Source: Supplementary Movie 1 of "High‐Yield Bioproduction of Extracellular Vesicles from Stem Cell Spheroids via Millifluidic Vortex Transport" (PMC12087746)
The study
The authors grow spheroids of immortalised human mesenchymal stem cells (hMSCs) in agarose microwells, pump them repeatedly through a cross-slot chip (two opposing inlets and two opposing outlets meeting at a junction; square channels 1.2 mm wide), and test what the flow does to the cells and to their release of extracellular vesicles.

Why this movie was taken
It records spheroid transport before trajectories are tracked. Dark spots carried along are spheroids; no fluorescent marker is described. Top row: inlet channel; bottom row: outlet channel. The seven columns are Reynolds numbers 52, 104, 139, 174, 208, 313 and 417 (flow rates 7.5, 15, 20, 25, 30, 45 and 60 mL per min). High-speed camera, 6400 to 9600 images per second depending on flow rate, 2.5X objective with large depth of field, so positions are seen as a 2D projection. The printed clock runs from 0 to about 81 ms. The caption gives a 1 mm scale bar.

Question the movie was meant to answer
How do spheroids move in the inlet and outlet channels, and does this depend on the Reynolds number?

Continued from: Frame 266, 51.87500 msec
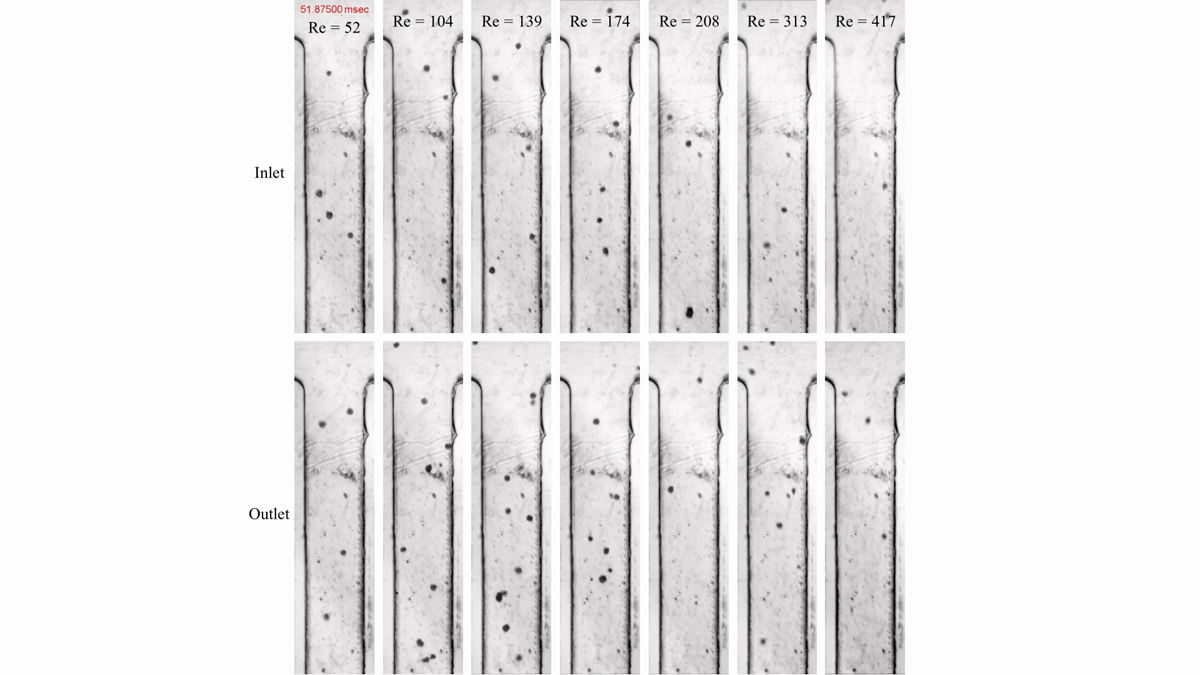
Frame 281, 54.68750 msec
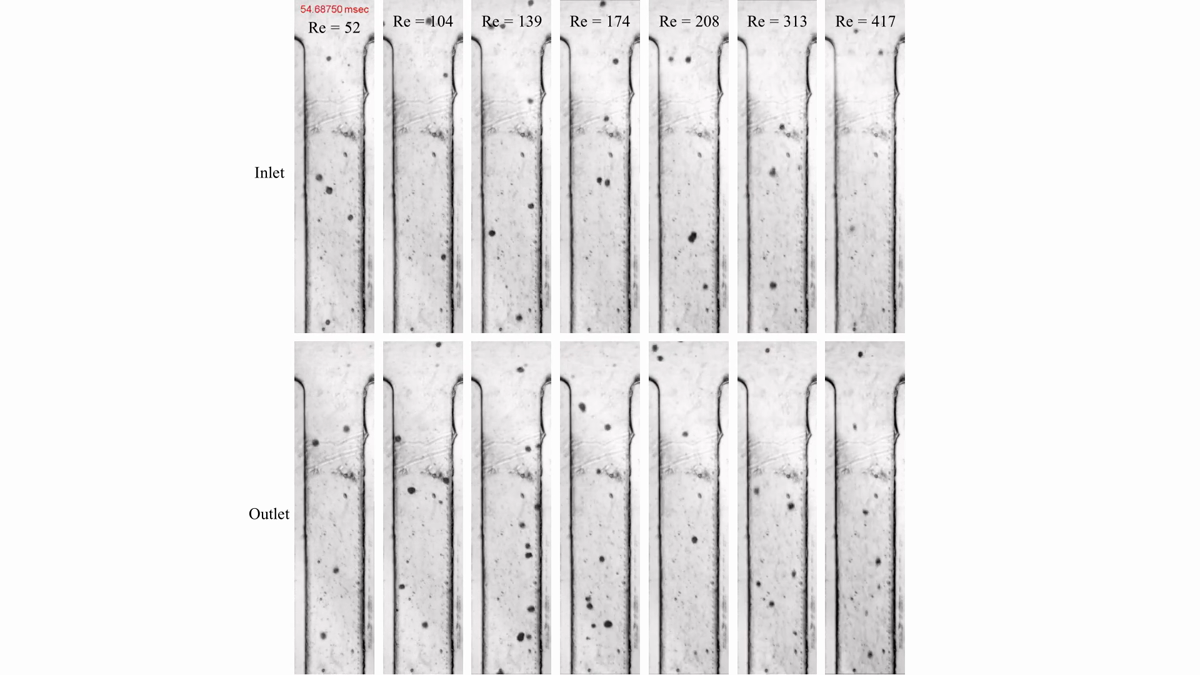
The outlet vortex now carries a whole multicell body across the channel at Re 174. A large irregular body enters beside one corner of the mouth and sweeps about 1 mm toward the opposite side while advancing only about 0.75 mm. It stays in one piece, so cell-cell adhesion and matrix probably hold through this turn, if it is a single body. Rotation outpacing downstream travel near the junction, seen earlier at Re 208, thus extends to lower flow.

Farther down that outlet, neighbours drift oppositely, one moving about 0.35 mm to one side and the larger about 0.1 mm to the other, probably because they lie at different depths. At Re 139, five spheroids instead shift together by 0.25–0.4 mm toward one side, crowding near the wall; probably they share the same half of the swirl and a similar shear history.

The inlet remains calm by comparison: the large Re 208 body advances 1.5 mm with only about 0.06 mm of sideways drift, still whole. A Re 313 inlet spheroid slants by about 0.1 mm meanwhile. At Re 174 one spheroid draws level with a slower neighbour, again suggesting that depth sets speed.

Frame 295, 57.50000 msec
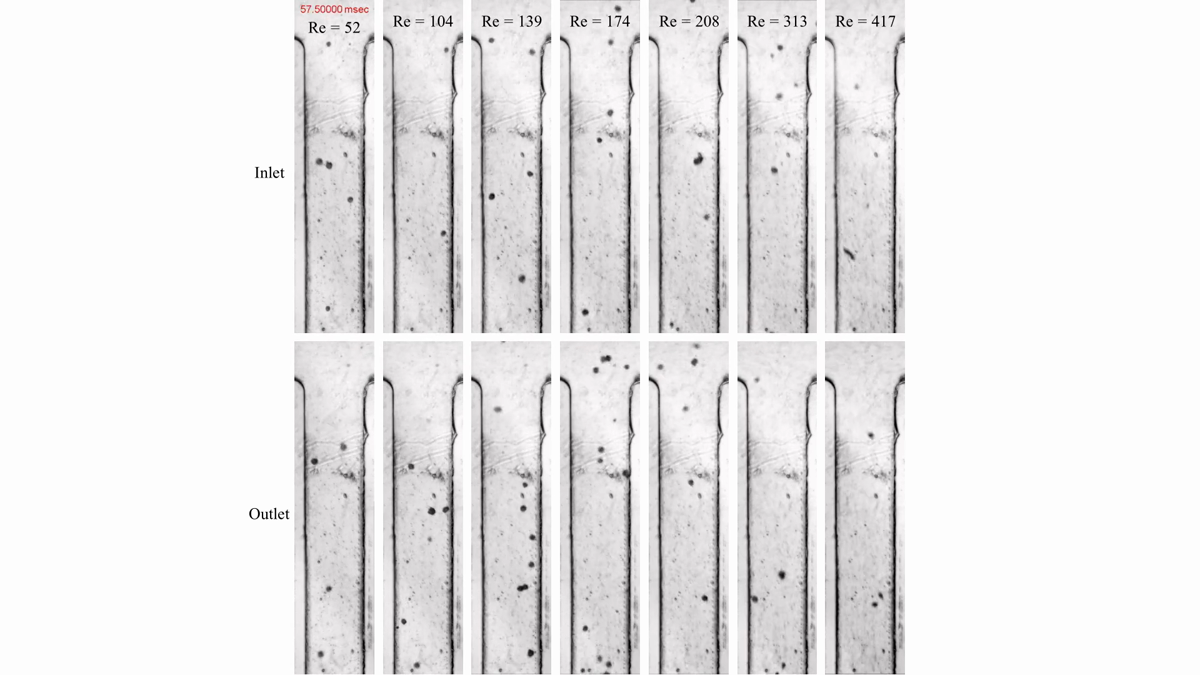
The junction brings spheroids from the two opposing inlet streams together. At Re 174, one from one side and two from the other converge toward mid-channel just above the outlet mouth, advancing little downstream, and by now two outlines meet there. Their cells are probably entering the slow, stretching region, though apparent contact may be overlap in depth.

Just inside that outlet, the large body reverses and sweeps about 0.85 mm back across the channel, to the wall on the side it came from, while moving 1.3 mm downstream. Its outline blurs during the return, so it is probably crossing at another depth, as a helical path requires. It passes a neighbour drifting the opposite way; they overlap briefly, then part without visible adhesion or break-up. A third, smaller spheroid slips about 0.2 mm upstream, hinting at slow or reversed flow near the vortex core, which would prolong its exposure.

In the Re 417 inlet, a rod-like body keeps its lane but turns by roughly 30°, its downstream end tipping toward the nearer side wall, as expected if mid-channel fluid pulls its inner side ahead. It may be a deformed or joined cell mass, or a fibre. The large Re 208 inlet body also turns and drifts about 0.1 mm sideways, apparently intact.

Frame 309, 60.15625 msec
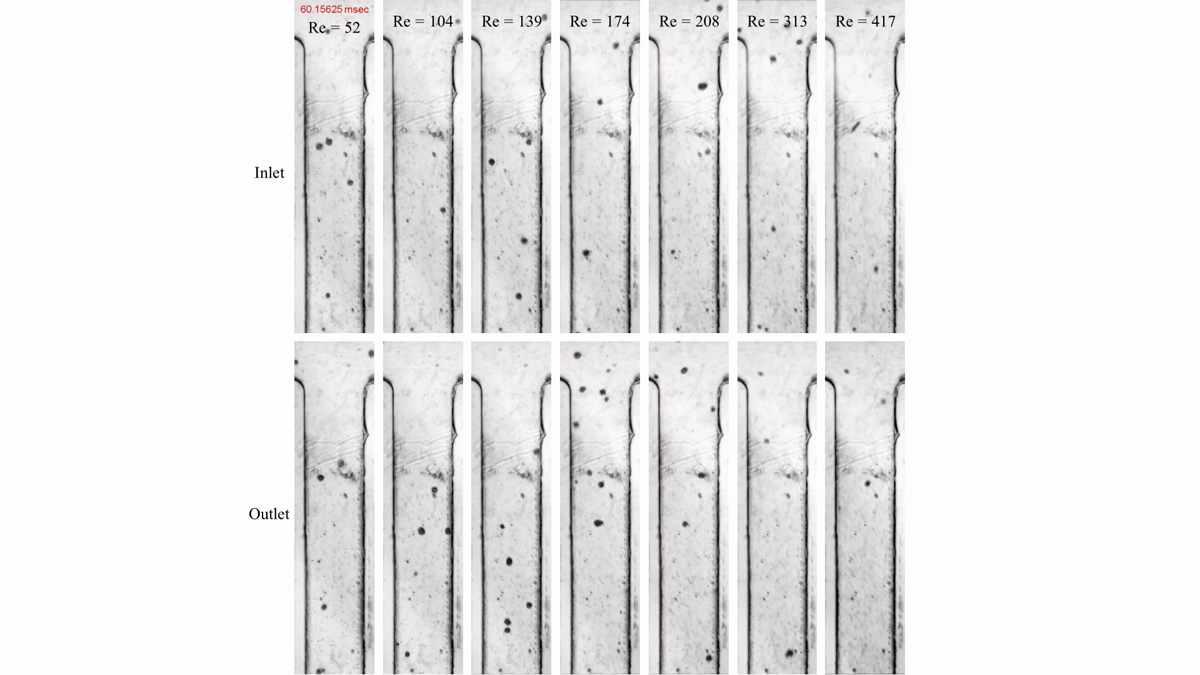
The outlet vortex now turns wall-side spheroids back toward the core. At Re 174 the large body reverses beside the side wall and returns about 0.55 mm inward while advancing about 1 mm, still whole. Its cells probably took a short shear pulse. Two smaller neighbours swing out and back while advancing only about half a millimetre, a tight turn with no further upstream slip. At Re 139 most of the crowded group moves inward by 0.3–0.45 mm, so crowding there is a phase of the swirl, not a stable lane. At Re 208 two spheroids swing in opposite directions, then both reverse, consistent with different phases of rotation.

The outlines that met above the Re 174 outlet part to about 0.4 mm within roughly 1 ms, with no sign of adhesion.

In the Re 417 inlet, the rod-like body turns through roughly 90° in the same sense without obvious bending. This supports shear-driven tumbling, which would expose its cells to alternating tension and compression.

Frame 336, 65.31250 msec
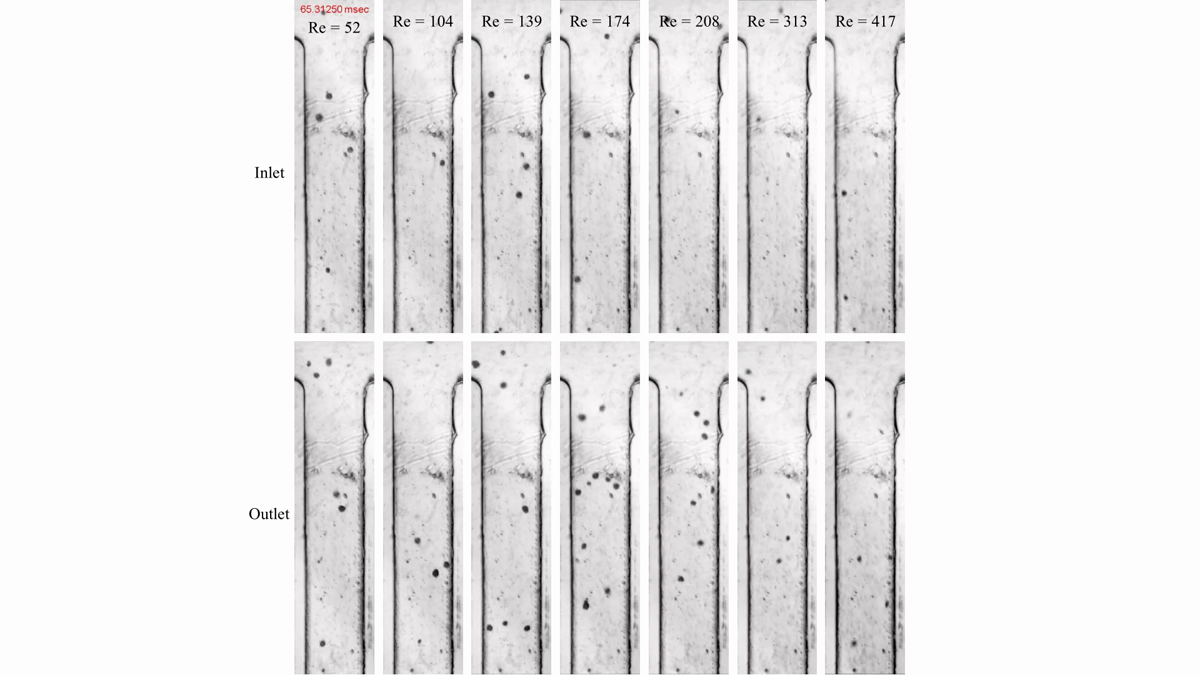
The outlet swirl moves spheroids at different depths in opposite directions, so neighbours soon part. At Re 139 what looked like one large body resolves into two within about 1 ms; they are about 0.7 mm apart a millisecond later and then travel downstream separately. They had been two distinct outlines shortly before, so this was passing overlap rather than a body pulled apart.

At Re 174 the large body swings about 0.4 mm one way and then 0.6 mm back while advancing roughly 1.7 mm, a small lobe still attached. A smaller spheroid crosses it the opposite way and parts with no sign of adhesion. At Re 104 two also swap sides, while one hugging the side wall advances least, as expected from wall drag. At Re 417 a spheroid moves about 0.4 mm out, then more than that back within 4 ms, sharp on the way out and blurred on the return, so the swirl with depth change operates at the highest flow too.

Three Re 139 inlet spheroids advance 1.4–2.1 mm with almost no drift. The large Re 208 body leaves the inlet mouth toward the nearer outlet within about 2 ms, and the rod-like Re 417 body slows as it leaves; neither visibly breaks or lingers.

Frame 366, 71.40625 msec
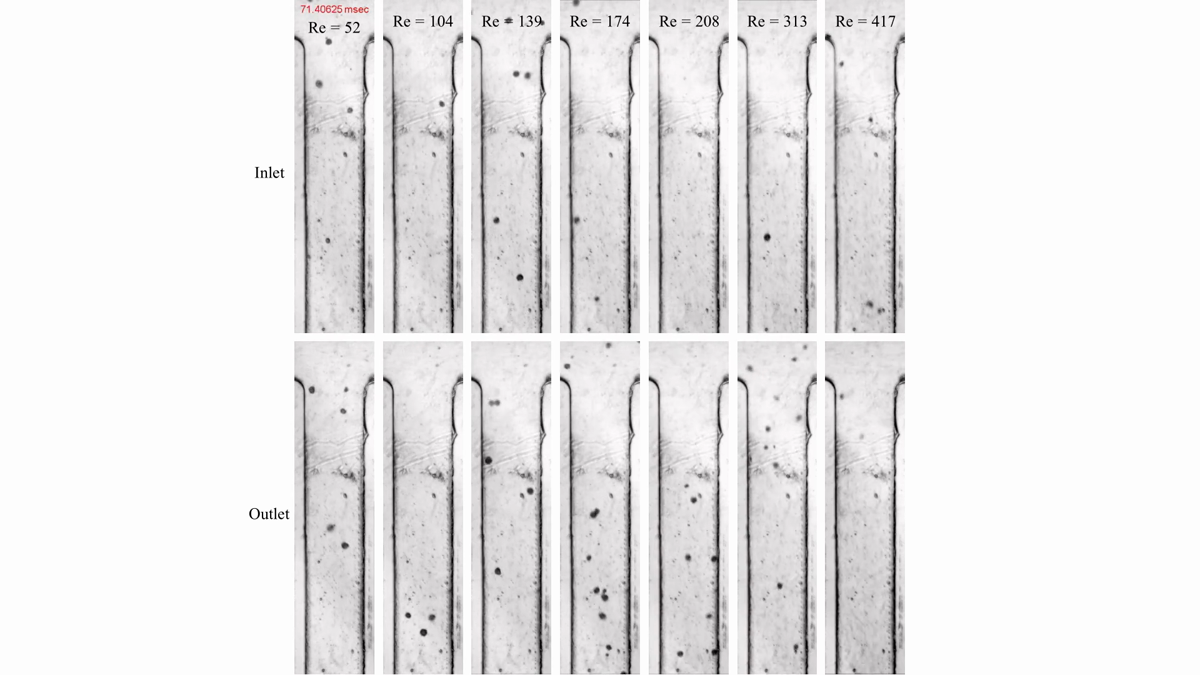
The outlet swirl now sorts spheroids that enter almost together onto different shear paths. At Re 139 three arrive near the mouth: one sweeps about 0.8 mm sideways, then returns about 0.6 mm while travelling downstream. The second moves to the side wall and stays beside it, and the third swings back and forth in the mouth, advancing least, probably near the vortex core. At Re 208 three close neighbours also disperse: two end level but nearly half a channel-width apart, while the third trails by about 1.2 mm.

At Re 174 two spheroids approach from about 0.7 mm until their outlines merge, then travel together for about 1 ms. Contact is possible, but depth overlap could look the same, and this is too brief for adhesion to form.

Inlet spheroids here nearly keep their lanes. At Re 174 one beside the wall covers only about 1.2 mm in 6 ms, whereas one nearer mid-channel at Re 139 covers 2.5 mm, so wall drag can outweigh the higher flow rate. No break-up is evident.

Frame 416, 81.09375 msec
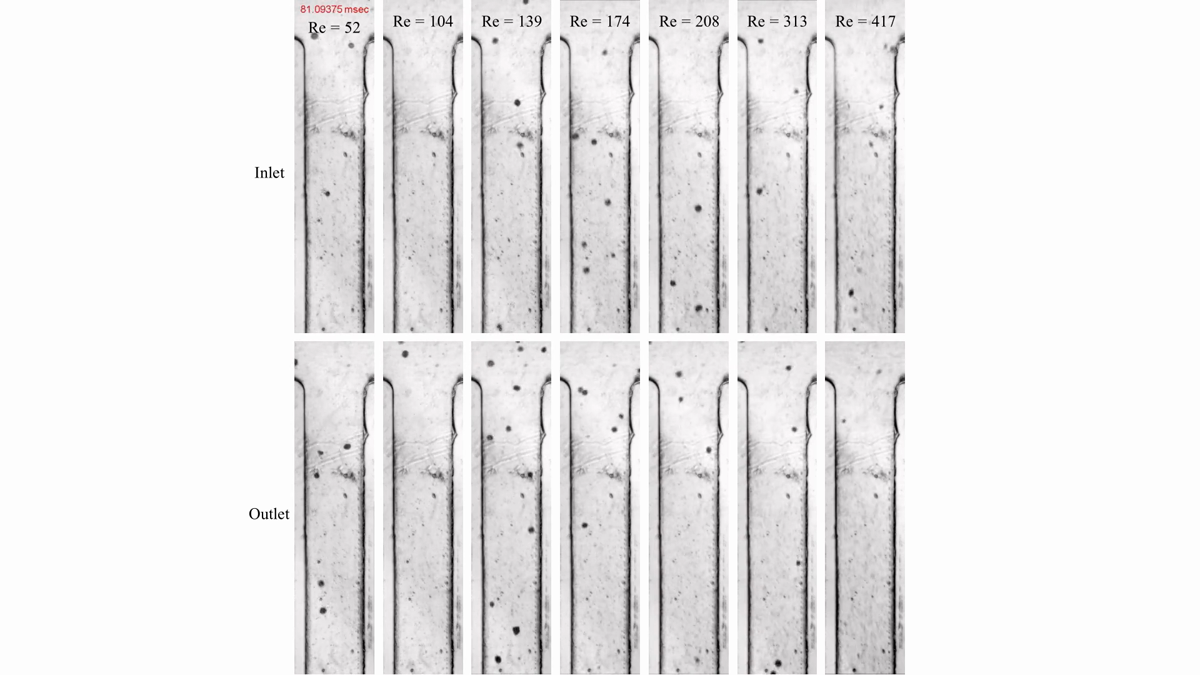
The outlet vortex carries spheroids across one another's paths to the end of the movie. At Re 139 a large one leaves the side wall, crosses about 0.8 mm in roughly 6 ms, then turns back. A neighbour starting near the opposite wall crosses about 0.65 mm the other way. Both advance about 3.4 mm, so similar transit times can hide different wall-shear histories.

The Re 174 pair that had merged is about 0.5 mm apart within 5 ms. They overlapped in depth or touched briefly, without lasting adhesion.

In the Re 139 inlet, one spheroid covers about 3.5 mm with almost no drift while another slants by about 0.12 mm. At Re 174 a wall-side one covers only 1.7 mm.

Across the movie, inlet lanes are straight at Re 52 and 104 and often slant gently from Re 139 to 313, while outlet paths swing across and turn back at every Re, including two clear cases at 417. Outlines are sharper crossing one way than the other, so depth changes with direction, as on a helix. No clear break-up is seen; whether the cells sense these shear pulses, or release more vesicles, cannot be read here.

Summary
The pumped fluid carries hMSC spheroids passively, so each spheroid's path sets the shear its cells meet. In the inlets, spheroids travel in orderly lanes, and those near a wall lag: at Re 104 one beside the wall covered about 1 mm in 5 ms while one near mid-channel covered 1.7 mm. Lanes are straight at Re 52 and 104, but at Re 139 to 313 many slant gently, such as the large Re 174 body that slid 0.44 mm sideways before the mouth (0–12 ms). At the junction some bodies slow briefly, but they leave view within about 2 ms.

In the outlets, spheroids swing across the channel and turn back, probably on a vortex formed at the junction. Reversals are visible by 5 ms at Re 139, 208 and 313, by about 12 ms at Re 52 and 104, by 20–30 ms at Re 174, and by 40 ms at Re 417. Their cells probably meet wall shear in pulses. Spheroids whose outlines merge usually part within milliseconds without lasting adhesion. No clear break-up is seen, and 81 ms of dark outlines cannot show whether cells respond or release more vesicles.

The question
The movie answers most of this. Inlet versus outlet is clear: inlet spheroids drift at most 0.1 mm per millimetre travelled, and usually far less, whereas outlet spheroids cross up to nearly the whole channel and reverse, at every Re. Depth is partly readable: in 109 of 114 outlet tracks followed in both directions, the outline was sharper crossing one way than the other, as expected on a helix. The sharper direction differs between panels, perhaps because the vortex can turn either way, as reported for other cross-slots [PMC10372015].

Some dependence on Re also shows. The fastest inlet spheroids go from about 0.18 mm per ms at Re 52 to 0.9 at Re 313, close to proportional. A half-swing shortens from about 10 ms at Re 52 to 4–5 ms at Re 104–139 and 2–3 ms at Re 174–313, while the distance travelled per half-swing stays near 1 mm without a clear trend, so swirl speeds up roughly with flow. Sideways speed fades downstream at Re 52 to 208. Inlet drift is absent at Re 52 and 104 (at most 0.07 mm over 5 mm) and reaches 0.2–0.4 mm at Re 139 to 313. No onset of the outlet swirl appears within the tested range. Re 417 rests on few tracks, two of them clear reversals (36–40 and 61–66 ms).

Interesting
First, neighbouring spheroids probably receive different shear doses. At Re 139 (71 ms), three entering together were swept across and back, held beside a wall, or delayed in the mouth. Confidence is high that paths differ, low that cells respond differently. Three-dimensional tracking with a calcium reporter, then vesicle counts from sorted spheroids, would test this.

Second, large bodies stay whole while tumbling and swinging across the outlet (Re 174, 53–65 ms), suggesting that cell-cell adhesion and matrix withstand these brief loads. Confidence is moderate, because damage below this resolution or after repeated passes would be missed. Compare spheroid size, viability and free cells over many passes, with cadherin blocked or matrix digested.

Third, inlet drift from Re 139 upward goes in opposite directions, and at Re 139, 174 and 313 its direction follows how sharp the outline is, so it probably depends on depth. A weak swirl in the feed could give this, and would set where spheroids enter the junction. Confidence is moderate for the drift, low for its cause. Imaging farther upstream, with the feed tubing straightened, would test it.

Fourth, the ragged Re 313 outlet body (20–34 ms) is a tumbling flat plate that smaller bodies pass, not a cluster coming apart. It may be a sheet of cells and matrix or debris. Confidence is high for the shape, low for identity. Nuclear and collagen labels would distinguish these.

